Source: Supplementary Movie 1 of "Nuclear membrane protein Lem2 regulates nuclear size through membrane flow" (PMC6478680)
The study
The authors ask what sets the size of the nucleus relative to the cell in the fission yeast Schizosaccharomyces pombe. They test inner nuclear membrane proteins, including Lem2, by deleting them and by disturbing membrane synthesis or nuclear transport.

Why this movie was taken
It shows wild-type cells (Lem2 present) given 10 µg/ml cerulenin, an inhibitor of fatty acid synthetase that reduces the membrane available to the cell. Companion movies show untreated wild-type cells and lem2∆ cells with and without the drug. Cells grow at 32 °C in a microfluidic chamber. One field, one panel: brightfield in magenta shows the cells; Cut11-GFP in green marks the nuclear envelope (maximum intensity projection). Cerulenin was added at -1 min; frames run from 0 to 300 min, one every 5 min (61 frames, played at 6 per second). No clock is printed. Scale bar 10 µm.

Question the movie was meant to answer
What happens to the nuclei and to the cells, in interphase and during division, when fatty acid synthesis is inhibited in wild-type cells?

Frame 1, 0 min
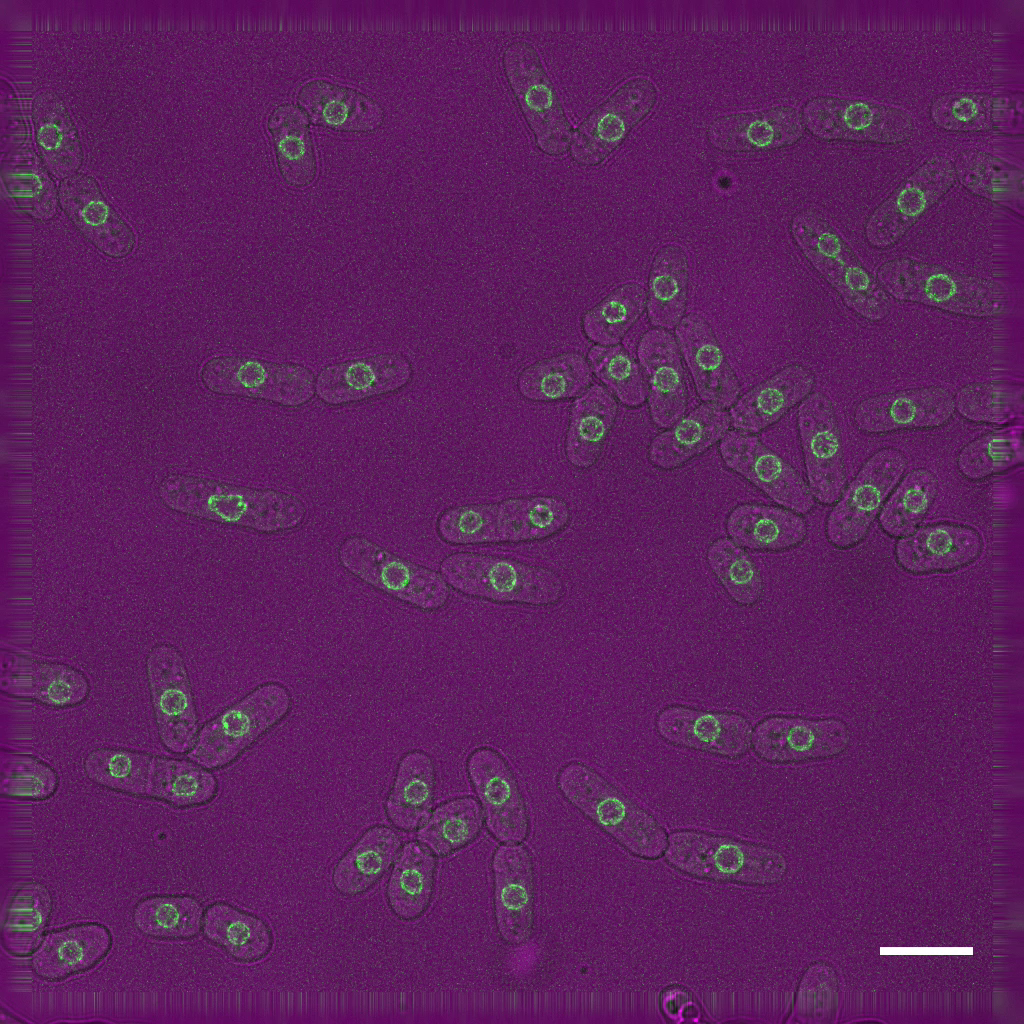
Fission yeast cells are rods that grow at their tips and divide by medial fission, and each normally keeps its nucleus at a roughly constant fraction of cell volume. Cut11, a transmembrane nucleoporin, outlines the nuclear envelope here; its dotted rings fit nuclear pore complexes spread over the surface. The envelope is continuous with the ER, so its growth draws on newly made phospholipid, and hence on the fatty acid synthetase that cerulenin blocks. Demand peaks in mitosis, which is closed in this species: turning one sphere into two of the same total volume takes about 26% more surface. The experiment asks whether nuclei can keep growing and dividing when membrane is scarce and Lem2 is present.

One minute after drug addition, the population still looks normal and asynchronous, so it serves as a near-baseline. Most cells are in interphase, with one smooth, round, central nucleus about 3 µm across, generally larger in longer cells. One cell is in late anaphase, its two small, equal nuclei still joined by a thin envelope bridge, and a few have two separated nuclei and are completing division. One long cell has an angular nucleus with bright Cut11 patches, probably early mitosis, when Cut11 is known to concentrate at the spindle pole bodies.

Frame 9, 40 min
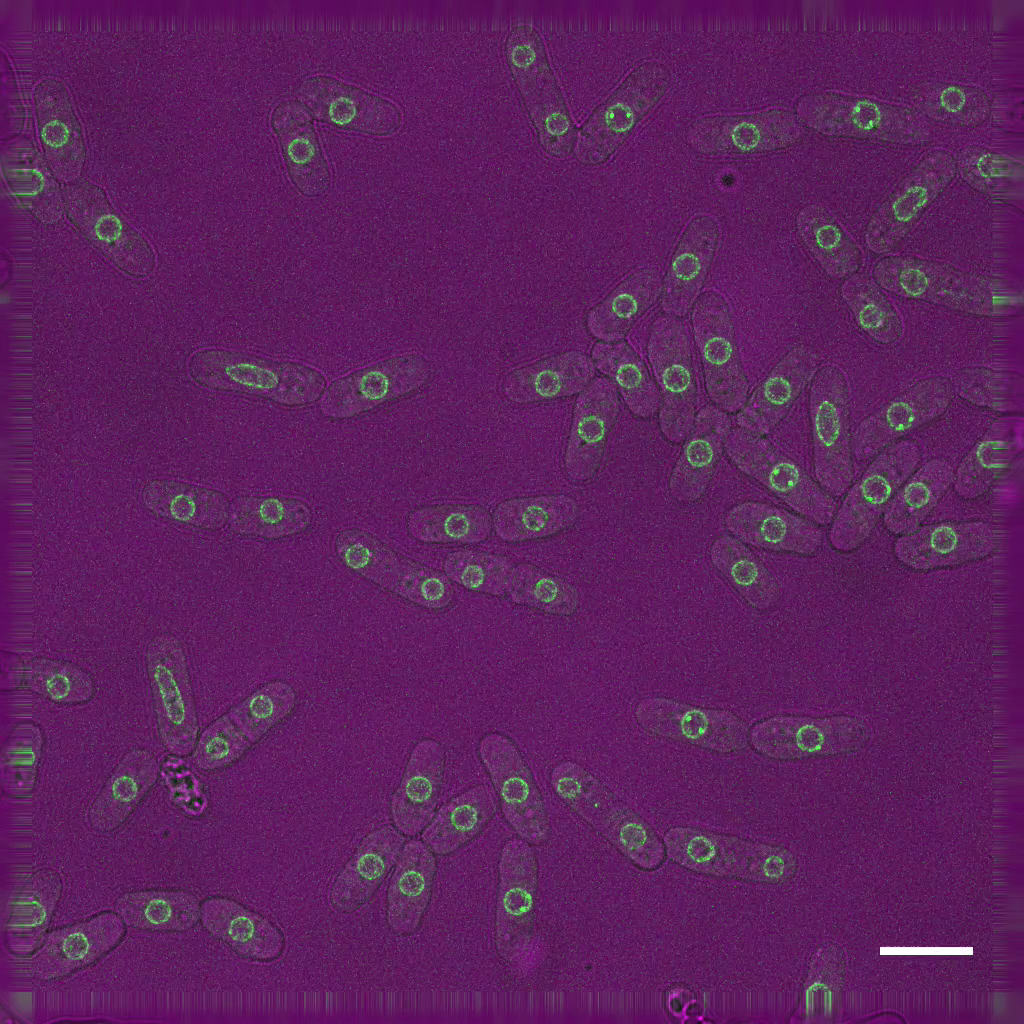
Cerulenin has not stopped growth or mitotic entry, but later mitoses are starting to struggle to remodel the envelope. Interphase cells have lengthened and keep smooth, round nuclei. The cell with the angular nucleus was indeed mitotic: within 5 min it formed a dumbbell, and it has since made two similar nuclei and a septum, like other early dividers. Their existing membrane was probably sufficient.

By 35-40 min, many nuclei carry bright Cut11 foci, consistent with spindle pole bodies, and several are spindle- or sausage-shaped. Elongation alone can be normal anaphase, but one sausage-shaped nucleus has shortened within 5 min, suggesting a spindle that could not hold the envelope extended. Two neighbouring long cells now hold one larger and one smaller daughter nucleus, with a Cut11 dot left between one pair. Fission yeast fatty acid synthetase mutants also make unequal nuclei, so limited membrane is the likely cause. One newly dividing daughter lysed by 5 min, perhaps too early to attribute to the drug.

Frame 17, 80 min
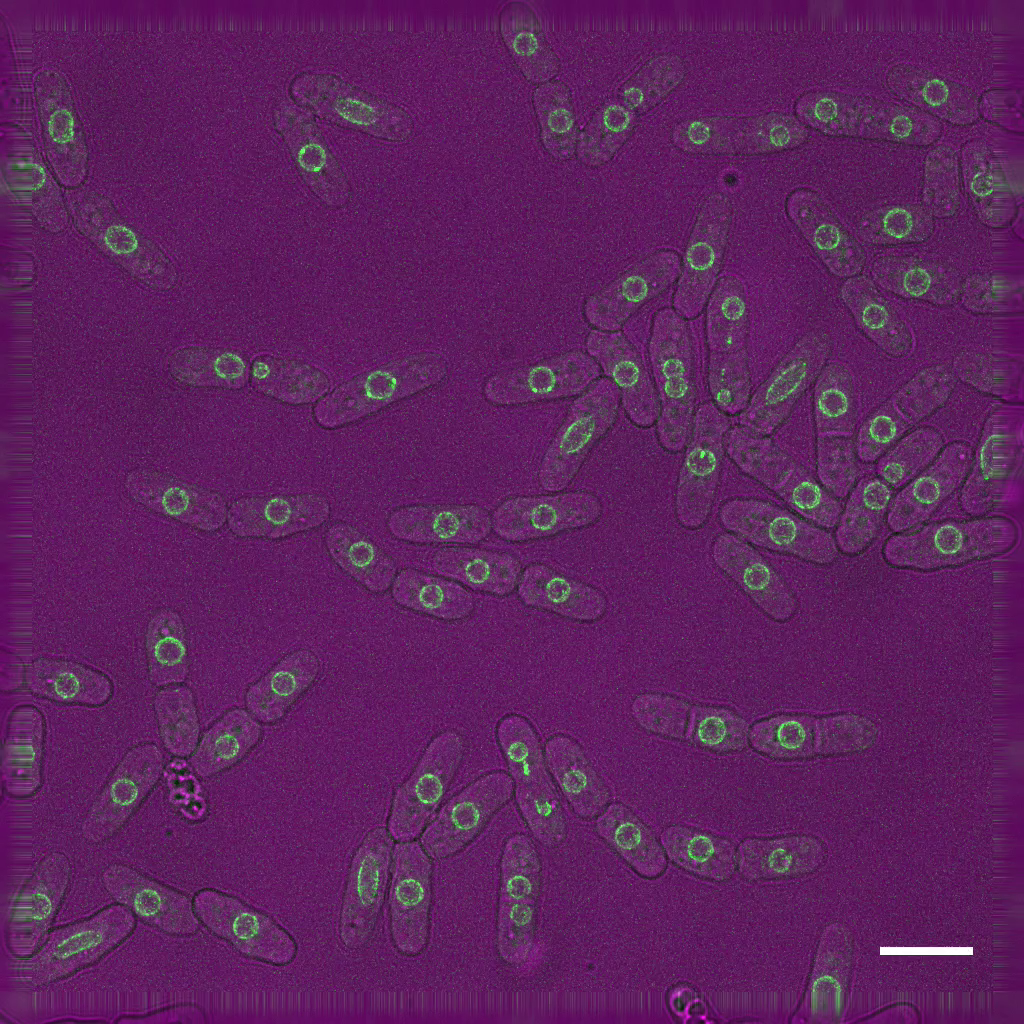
Mitosis is now failing in many cells, but cytokinesis carries on. In the cells that showed paired Cut11 foci or a sausage-shaped nucleus at 40 min, nuclei stretched into spindle shapes, and many then rounded back into one nucleus within 5-10 min, supporting the earlier reading of failed extension. The spindle probably pushes against an envelope that cannot gain enough area, then buckles, breaks or disassembles; microtubules are not labelled.

Septa still form, so at least six cells now have a nucleus on one side and an apparently anucleate compartment on the other. The septation machinery evidently does not wait for nuclear division. With another fatty acid synthase inhibitor, chromosomes in about half the cells began to part, came back together and were followed by a septum (PMC4813296), so the retained nucleus here may hold both chromosome sets, but DNA is not visible.

Outcomes vary: some cells make large-small pairs, two of them trailing a string of Cut11 dots along a probable bridge remnant; some make nuclei that stay touching; a few still divide almost equally. Interphase cells keep lengthening with round nuclei, so mitosis exposes the shortage first.

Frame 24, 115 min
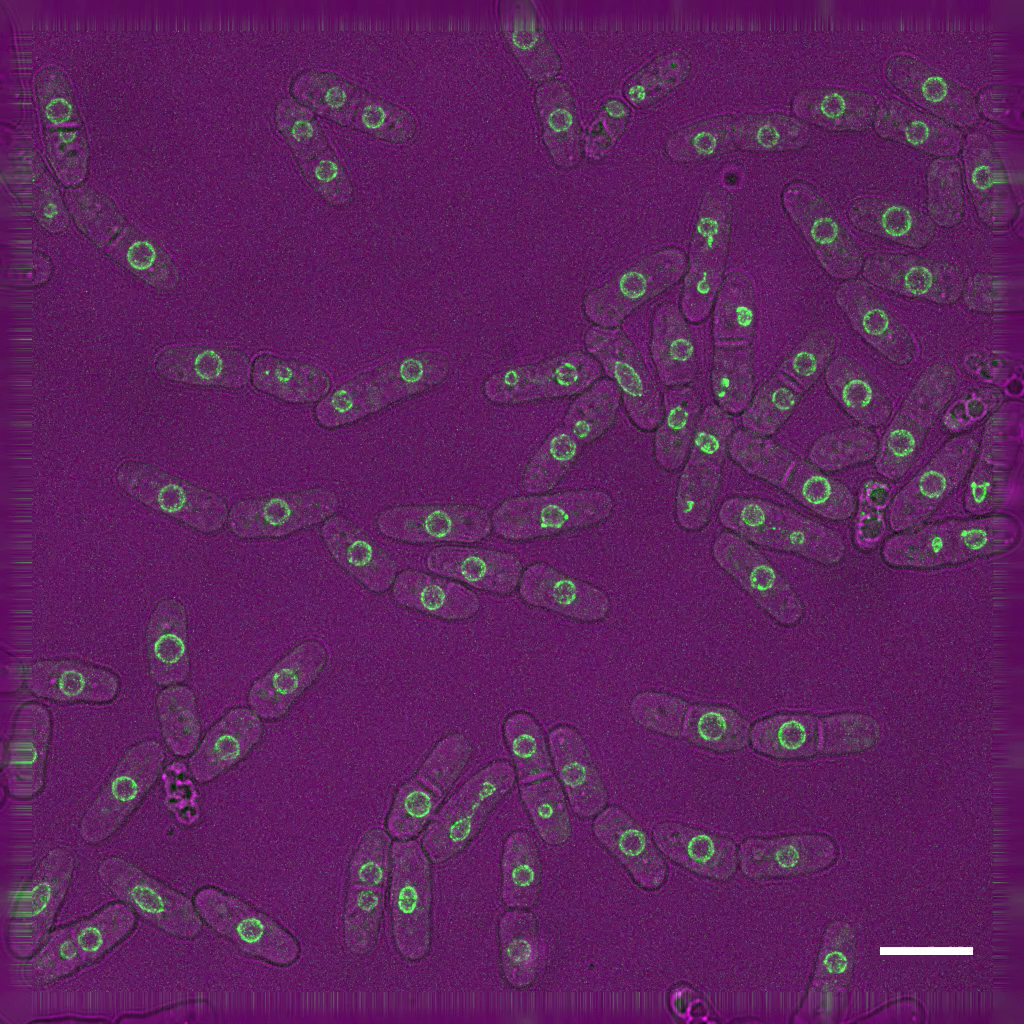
Mitotic cells still assemble extending nuclei, but the envelope is often shared out unevenly between the daughters. In several long cells the nucleus became spindle-shaped, then within about 5 min left a larger nucleus, a trail of Cut11 dots and a small remnant near the far tip. A dotted bridge is not abnormal in itself, since the cell in late anaphase at 0 min passed through one on its way to two equal nuclei; the unequal ends are. The spindle, unlabelled here, probably draws out a thin tether because little new membrane can feed it; whether the envelope tears cannot be seen. Other cells, including the two neighbouring mitotic cells isolated from the rest, made nearly equal nuclei, perhaps because membrane reserves differ. Still others rounded back to one nucleus and septated an anucleate compartment.

Two of the touching pairs have since moved apart and now lie on opposite sides of a septum.

Consequences now reach the whole cell. Daughters from two pairs with small or unequal nuclei shrank or lysed after septation, and some small nuclei became compact, Cut11-bright clumps. Failed separation or weak membranes could each explain the lysis. Interphase nuclei remain round.

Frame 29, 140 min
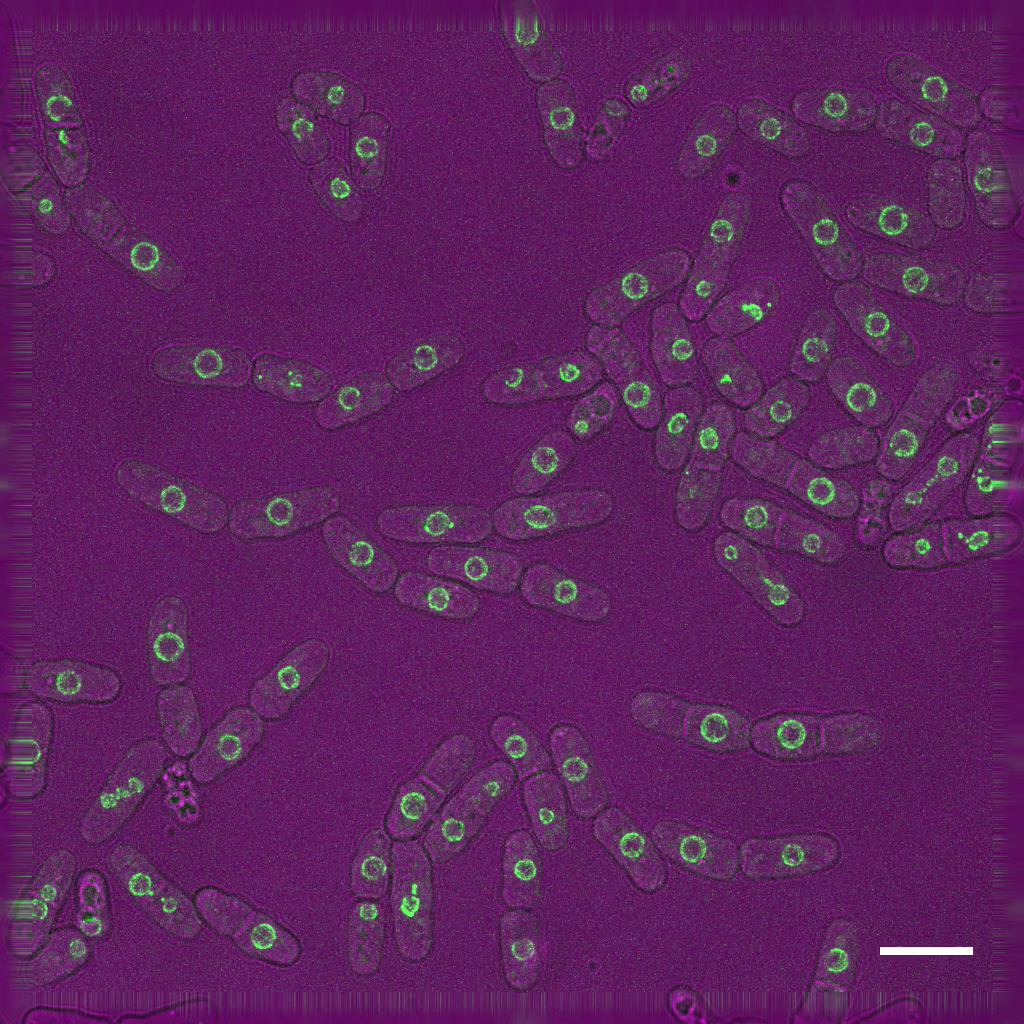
Interphase cells still have round nuclei, while those entering mitosis repeat the uneven, tethered division. In four cells, a stretched nucleus became a beaded Cut11 string within 5-10 min. Two of these have since resolved into a larger and a smaller nucleus. One neighbouring cell instead rounded back to a single nucleus within 5 min, and another has stayed spindle-shaped for about 20 min, suggesting a delay in anaphase.

Not every small product is a dead remnant. In one long cell, the smaller nucleus swelled into a smooth ring as its trail of dots disappeared and a septum formed; it probably imported protein and drew on ER or tether membrane. Elsewhere, a tip remnant faded, and two separated daughters kept collapsed Cut11 clumps.

Cells still separate, and near-equal dividers yield intact daughters. One small-nucleus daughter shrank, but in another pair it was apparently the daughter with the larger nucleus that lysed. Nuclear size alone therefore does not explain death; failed chromosome segregation or weak membranes remain possible.

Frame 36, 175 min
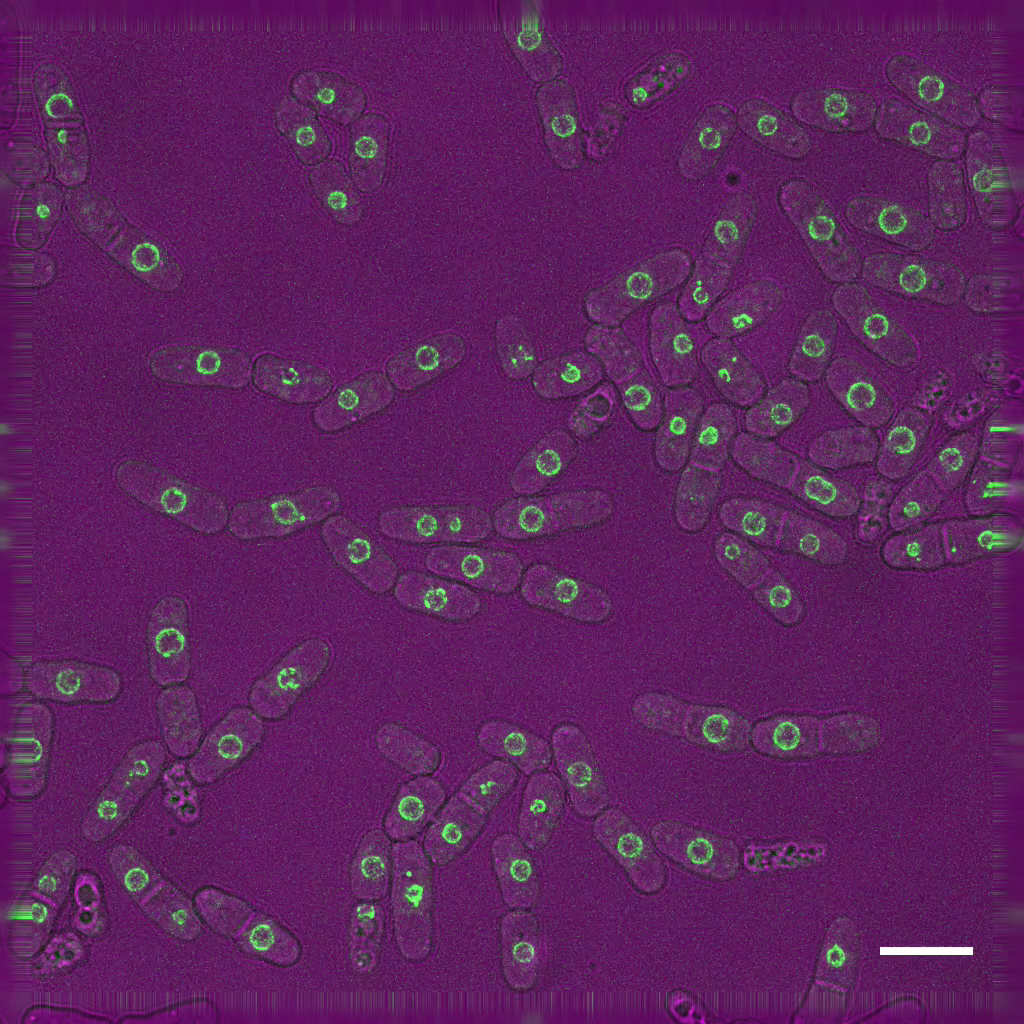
Cell growth has almost stopped while divided nuclei keep failing. Total cell area in the field rose by nearly half in the first 100 min but has not increased since 140 min, and intact isolated cells have slowed too, so the lipid shortage, or a stress response to it, now seems to limit the whole cell.

Daughter nuclei are still being made unequally. The cell with the beaded Cut11 string resolved into a larger and a smaller ring with a septum starting between them. One long cell stretched its nucleus by 150 min, then left two unequal nuclei lying close together. Elsewhere, a small ring broke into dots beside a new septum, and one separated pair now holds Cut11 clumps. These envelopes may be unstable, though defective chromosome segregation could do the same.

One nucleated compartment, already walled off from an anucleate sister, has an elongated nucleus from 160 min, perhaps a second mitotic attempt.

Cell separation continues without a nucleus: one anucleate compartment came free intact by 160 min, whereas another lysed by 170 min, leaving its nucleated sister intact. A cell with a round nucleus also collapsed between 170 and 175 min, but it was the smaller-nucleus daughter of one of the first uneven divisions, so an inherited defect could explain it as well as a weak plasma membrane or wall. Most interphase nuclei remain round.

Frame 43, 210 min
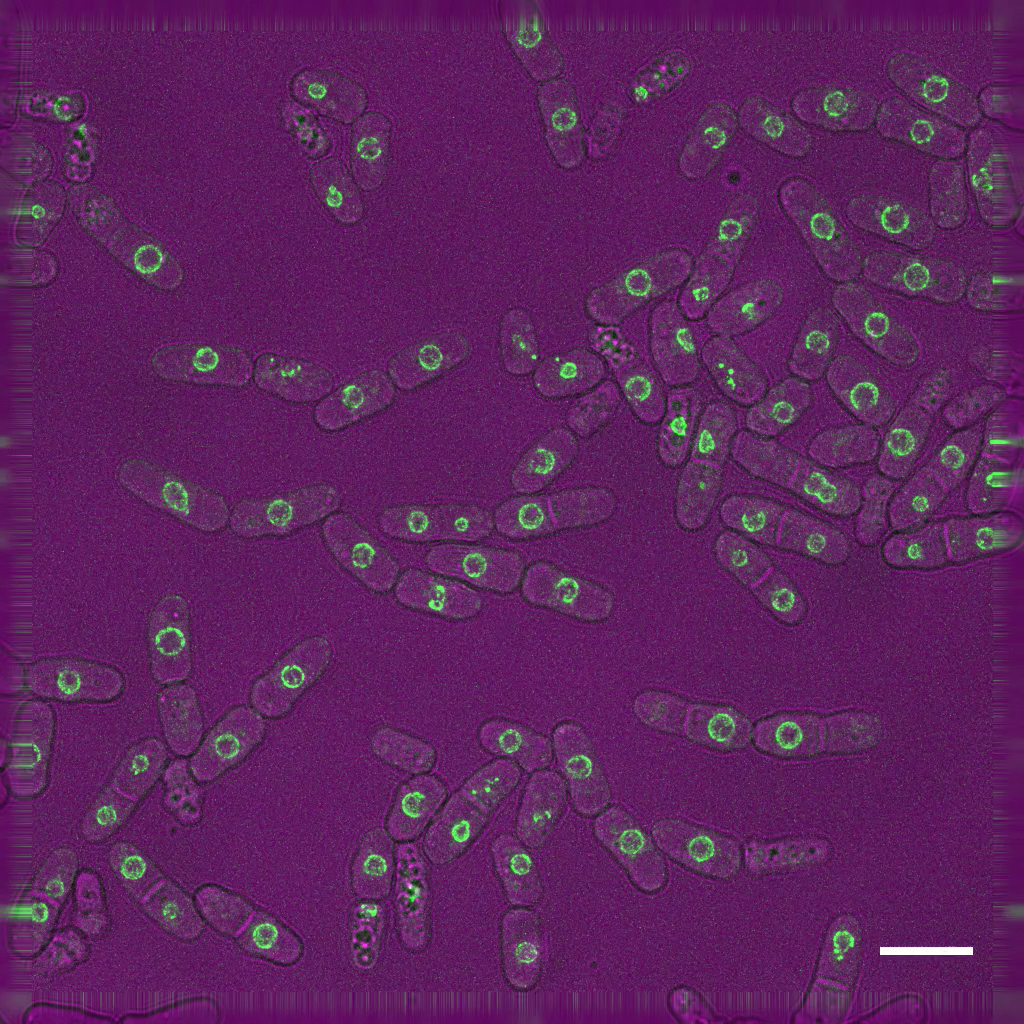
Failed mitoses continue, and more cells are now dying during or after abnormal division. In one long cell the nucleus was spindle-shaped at 180-190 min but had rounded back into a single nucleus by 195 min. The cell whose nucleus had stayed spindle-shaped for about 20 min before 145 min, and then rounded up, has now built a septum that leaves its other half anucleate; the delay did not rescue nuclear division, and cytokinesis went ahead.

Some products do keep resolving: the close, unequal nuclei in one long cell have moved apart, and the elongated nucleus beside an anucleate compartment has narrowed into two touching lobes. That weakly supports a second division attempt, though it is far slower than normal anaphase.

Other envelopes are deteriorating, with several small Cut11 rings collapsing into clumps or dots. At least five compartments have lysed, including both daughters of one unequal pair, a compartment with a clumped nucleus and an anucleate half whose nucleated sister survives. Damaged nuclei therefore cannot be the only cause; post-division wall or plasma-membrane weakness probably contributes. Many interphase nuclei remain round.

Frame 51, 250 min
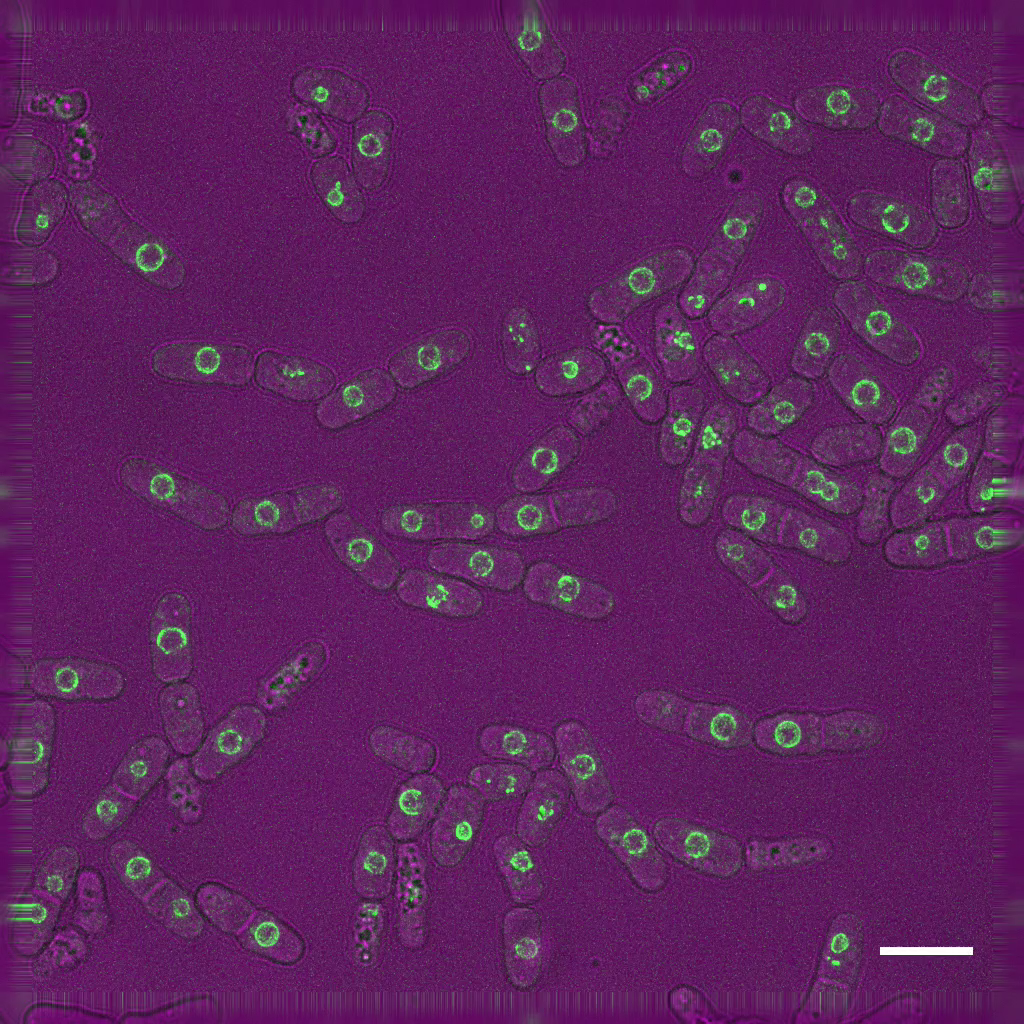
Growth remains stalled: most interphase cells keep their round nuclei but have not visibly lengthened in 40 min, during which total cell area in the field fell by about 2% through lysis, whereas the untreated companion field gained about 15%. Lipid shortage probably limits plasma membrane and secretion as well as the envelope, or a stress response has slowed growth.

Few cells enter mitosis, but one repeats the tethered division: its round nucleus elongated by 215 min, became irregular by 225 and by 230 was a large ring joined by beaded Cut11 to a small one. The string still persists at 250 min, so clearing the tether is slower than making it. The spindle-shaped nucleus seen at 210 min in another long cell instead rounded back into one, off-centre.

The two touching lobes beside the anucleate compartment have not parted, weakening the second-division reading. Damaged nuclei keep fragmenting, yet one septated pair, with a compact nucleus and Cut11 dots, separated into two intact daughters. Conversely, a cell with a round nucleus lysed between 235 and 240 min; it came from an early, near-equal division at about 10 min, so an uneven division is not required for death and weakness at the cell surface is more likely.

